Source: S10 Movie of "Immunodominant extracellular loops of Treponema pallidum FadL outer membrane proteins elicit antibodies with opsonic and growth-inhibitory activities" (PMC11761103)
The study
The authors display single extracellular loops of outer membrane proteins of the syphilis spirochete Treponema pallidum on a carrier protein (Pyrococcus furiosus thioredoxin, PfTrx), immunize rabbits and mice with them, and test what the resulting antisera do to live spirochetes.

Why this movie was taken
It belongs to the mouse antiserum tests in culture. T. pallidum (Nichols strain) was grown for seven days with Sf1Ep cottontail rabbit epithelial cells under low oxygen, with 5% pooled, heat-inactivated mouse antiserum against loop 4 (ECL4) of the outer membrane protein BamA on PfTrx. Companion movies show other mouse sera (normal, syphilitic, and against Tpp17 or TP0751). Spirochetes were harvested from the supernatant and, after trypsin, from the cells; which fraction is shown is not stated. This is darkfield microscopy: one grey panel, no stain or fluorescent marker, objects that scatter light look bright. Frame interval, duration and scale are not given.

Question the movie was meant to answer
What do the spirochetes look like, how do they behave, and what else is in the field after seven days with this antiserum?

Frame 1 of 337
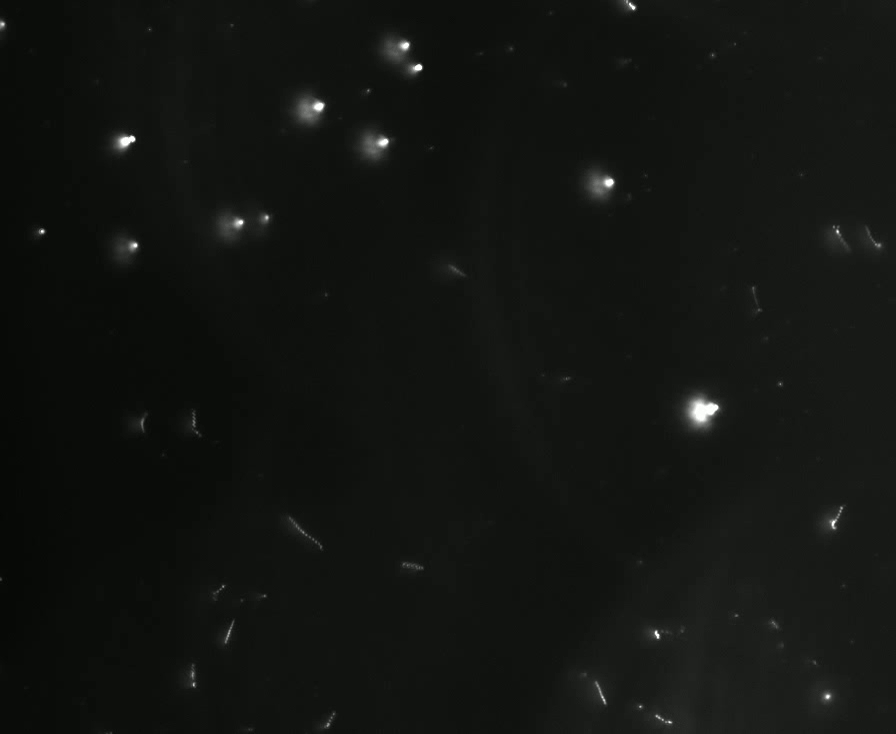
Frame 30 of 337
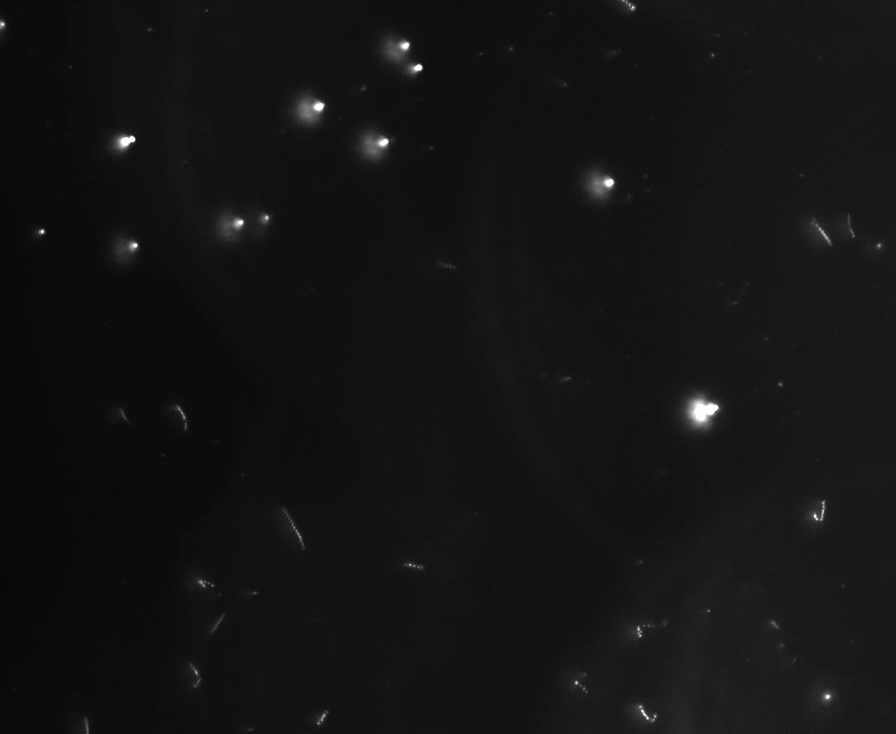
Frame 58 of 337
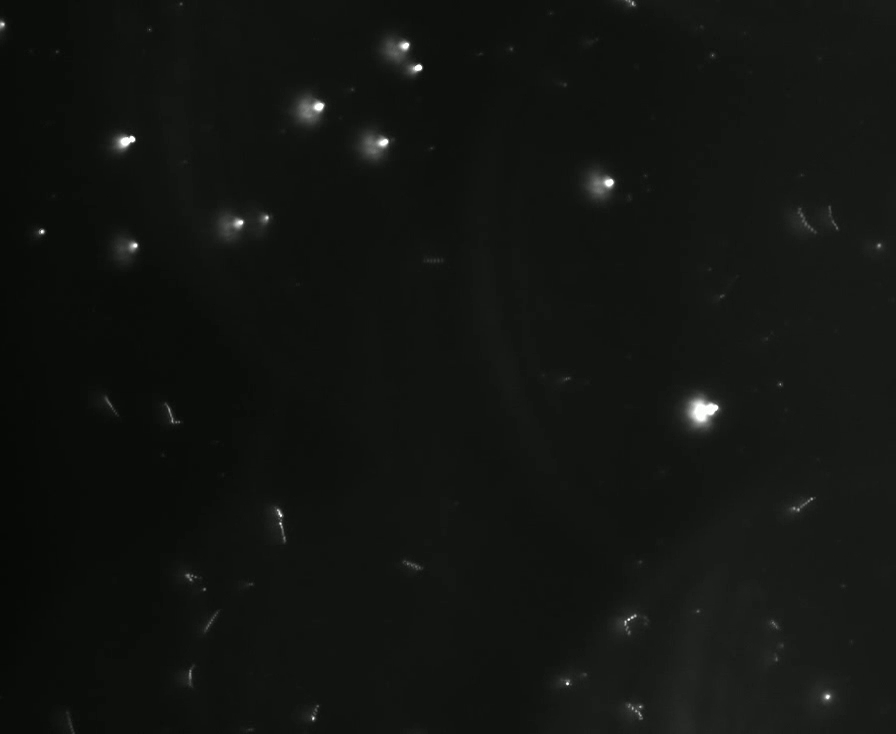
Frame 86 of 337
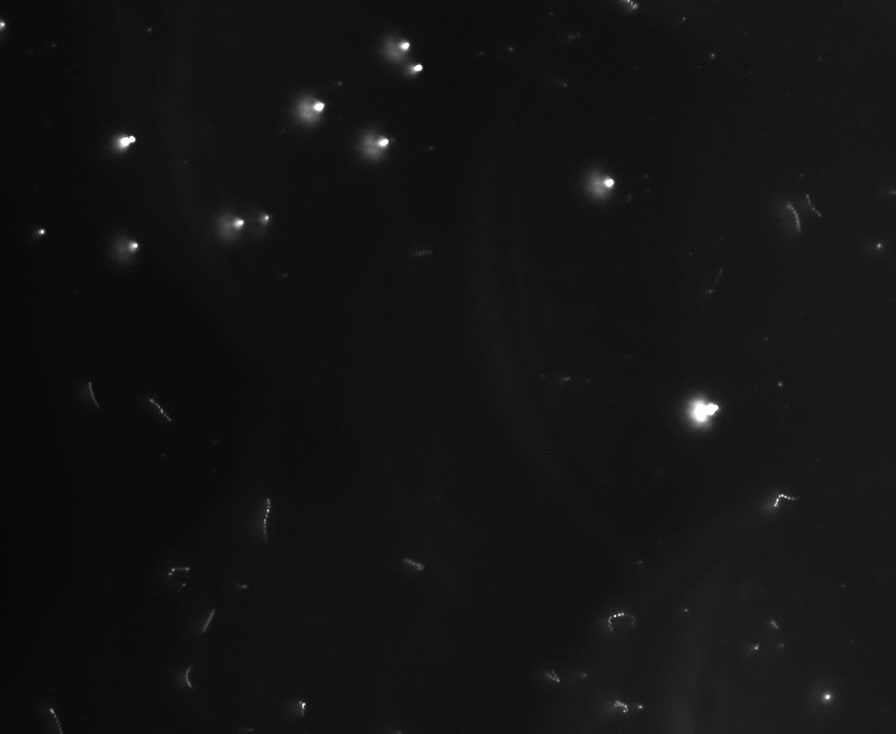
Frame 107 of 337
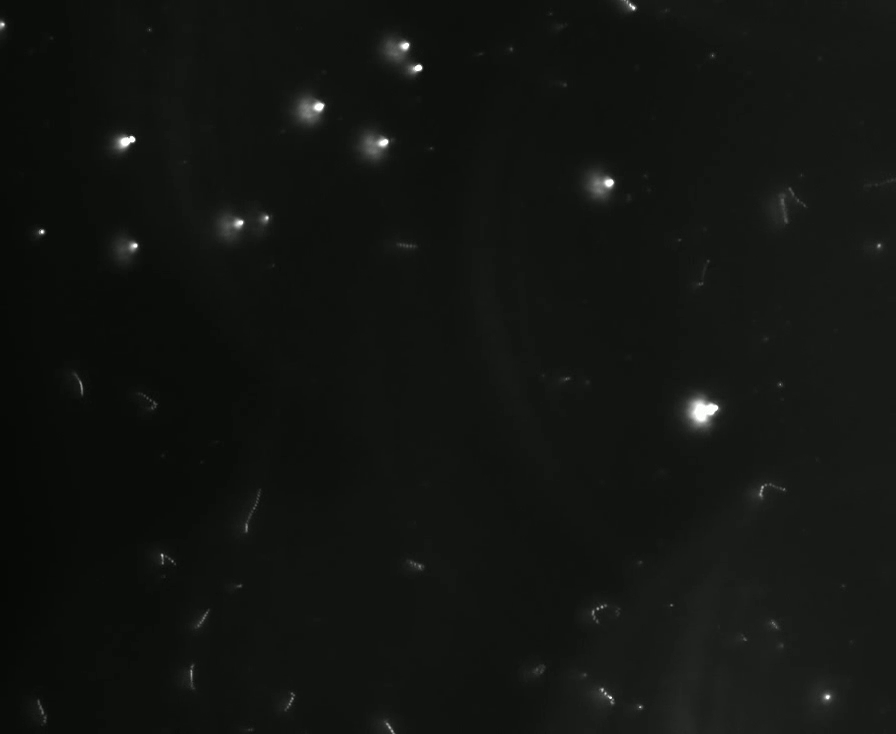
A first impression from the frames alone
Two neighbouring spirochetes spin steadily, in opposite apparent senses, without bending much or moving ahead of the drift. Seen: in the shorter rod the bright coil beads travel toward the same end throughout, including after the rod swings roughly 45 degrees (frames 149-168). At frames 107-128 the longer cell's beads run the other way while it lies at a similar angle in the same drift. Established: a rotating helix shows travelling beads, and periplasmic flagella spin treponemes. Inference: a shared shear flow should roll both cells alike, so at least one is probably powered after seven days with anti-ECL4. The bead sense did not visibly reverse, which suggests long one-way runs. Spin without outrunning the drift could mean little grip in thin fluid, or thrust cancelled between the ends.

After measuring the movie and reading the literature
Two syphilis bacteria spin one way, as usual
After a week in mouse anti-BamA-loop serum, two free syphilis spirochetes spin about their long axis for tens of turns in opposite apparent directions; a few cells in normal or syphilitic mouse serum do the same, so this looks like ordinary live-cell motility, which the paper already sums up as unaffected.

The boldest claim kept is narrow: two named cells spin one way for tens of turns, and motors are the likely cause. The test that would settle the cause, killed cells in the same flow, cannot be run on these movies, and the frame interval is unknown.

Seen. Both cells were followed through all 337 frames and unrolled into kymographs. In the short cell, beads move toward one end in 14 of 14 blocks of 24 frames, about 0.13 turn per frame and 28 net turns in usable frames. The long cell does so in 12 of 14 blocks, about 25 net turns. Around frames 107-128 they lie almost parallel while their beads run opposite ways. Both halves of each cell agree.

Against the first reading. The long cell bends clearly, and brief reversals in it cannot be excluded. Whether either cell outruns the drift is undecided, because the answer changes sign within the uncertainty of flow direction. Steady spin is not general: 3 of 12 free tracks here show it strongly, and 8 of 12 are within error of zero.

Other movies. Similar travel appears in 1 of 1 usable track in syphilitic mouse serum, 2 of 4 in normal mouse serum, and tentatively 1 of 9 with anti-Tpp17. In rabbit sera reported to immobilise the cells it is 0 of 4, with coils resolved and step-to-step jitter like the short cell's. With spin in only 7 of 26 live tracks, 0 of 4 could occur by chance about a quarter of the time. This control agrees with motor drive without proving it.

Inferred. Motor drive rests mainly on physics. Rolling by flow would need far more shear than the drift allows, the short cell keeps spinning when nearly aligned with the flow (more slowly in the second half), and 8 of 9 cells in the fastest-drifting movie show no clear spin. Depth was not measured, so rolling is kept at about 7%. Aliasing could flip the long cell's sense but not create its spin.

Opposite senses need no special cause, since a cell may point or drive either way. Axial rotation of free T. pallidum near 1.6 Hz is published (PMC6338379), and poor progress of treponemes in thin fluid is too (PMC7225975).

The source paper says mouse ECL antisera, citing this movie, did not affect motility, while attachment fell to 45% from 84%. Fig 6E shows counts only. What remains is a number for two cells behind a known statement. Whether the share of spinning cells changes with antiserum is open.

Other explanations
Passive rolling in sheared drift, about 7%. For: the field drifts; cells either side of mid-depth could roll oppositely; no flow-matched killed control (S1/S5 drift is only 0.2-0.5 px/frame). Against: A turns about 0.8 rad/frame, needing about 16 px/frame velocity difference over 10 px depth, while measured drift is 0.4-1.3 px/frame (inference); A spins when nearly along the flow; in S8, drifting about 2.8 px/frame, 8 of 9 tracks show no clear net spin. Cell depth was not measured.
Aliasing reversing the apparent sense: about 5% for A and 10% for B (separate from the cause, since the spin itself would remain). For: B's steps reach 0.4 cycle. Against: A's steps form one peak near 0.13, B passes smoothly through slow phases. Contrast against speed gave no information.
Brownian axial rotation, about 2%: the four immobilised cells jitter as much per step (SD 0.11-0.14 vs 0.12 in A) but have zero mean.
Tracking, codec or drift artefact, about 3%: end-midpoint motion was subtracted, synthetic shifts recovered, net bead travel exceeds cell length, no repeated patches.
Thrust cancelled between the ends: both halves of A and B carry beads the same way, which does not favour it; not tested in non-spinning cells.

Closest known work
Nearest: PMC6338379 (opened in part): darkfield video of live T. pallidum, axial rotation counted frame by frame, 1.58 Hz free and about 2.5 Hz on platelets, translation 0.65 um/s; heat-treated cells non-motile. Same: axial rotation of free cells. Differs: no antiserum, rabbit-grown cells. What is left as new: only a per-cell signed measure in two cells after mouse anti-BamA/ECL4.
PMC7225975 (opened in part): review; T. denticola does not swim without polymers; opposed motor rotation at the two ends is needed to turn the body.
PMC12413778 (opened in part): lesion T. pallidum shows vigorous rotation and forward movement, fading over hours.
PMC12808356 (opened in part): rabbit anti-BamA/ECL4 and FadL-loop sera inhibit growth and neutralise infectivity; no rotation in passages read.
PMC11708019 (opened in part) and PMC6020297 (opened in part): motile cultured T. pallidum; no rotation measurement in passages read.
PMC13720188 (opened by keyword, no match).

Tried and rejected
Self-displacement against neighbours' drift: inconclusive, sign depends on flow direction. Contrast against speed as an aliasing test: uninformative. First tracker for B failed at bends and tilts, so only coherent frames count. B's apparent reversal near frames 172-175 partly follows movement of the cell ends and was corrected. Spinning fraction live vs immobilised (7 of 26 vs 0 of 4): too few immobilised cells to separate. Non-spinning live cells were not sorted.

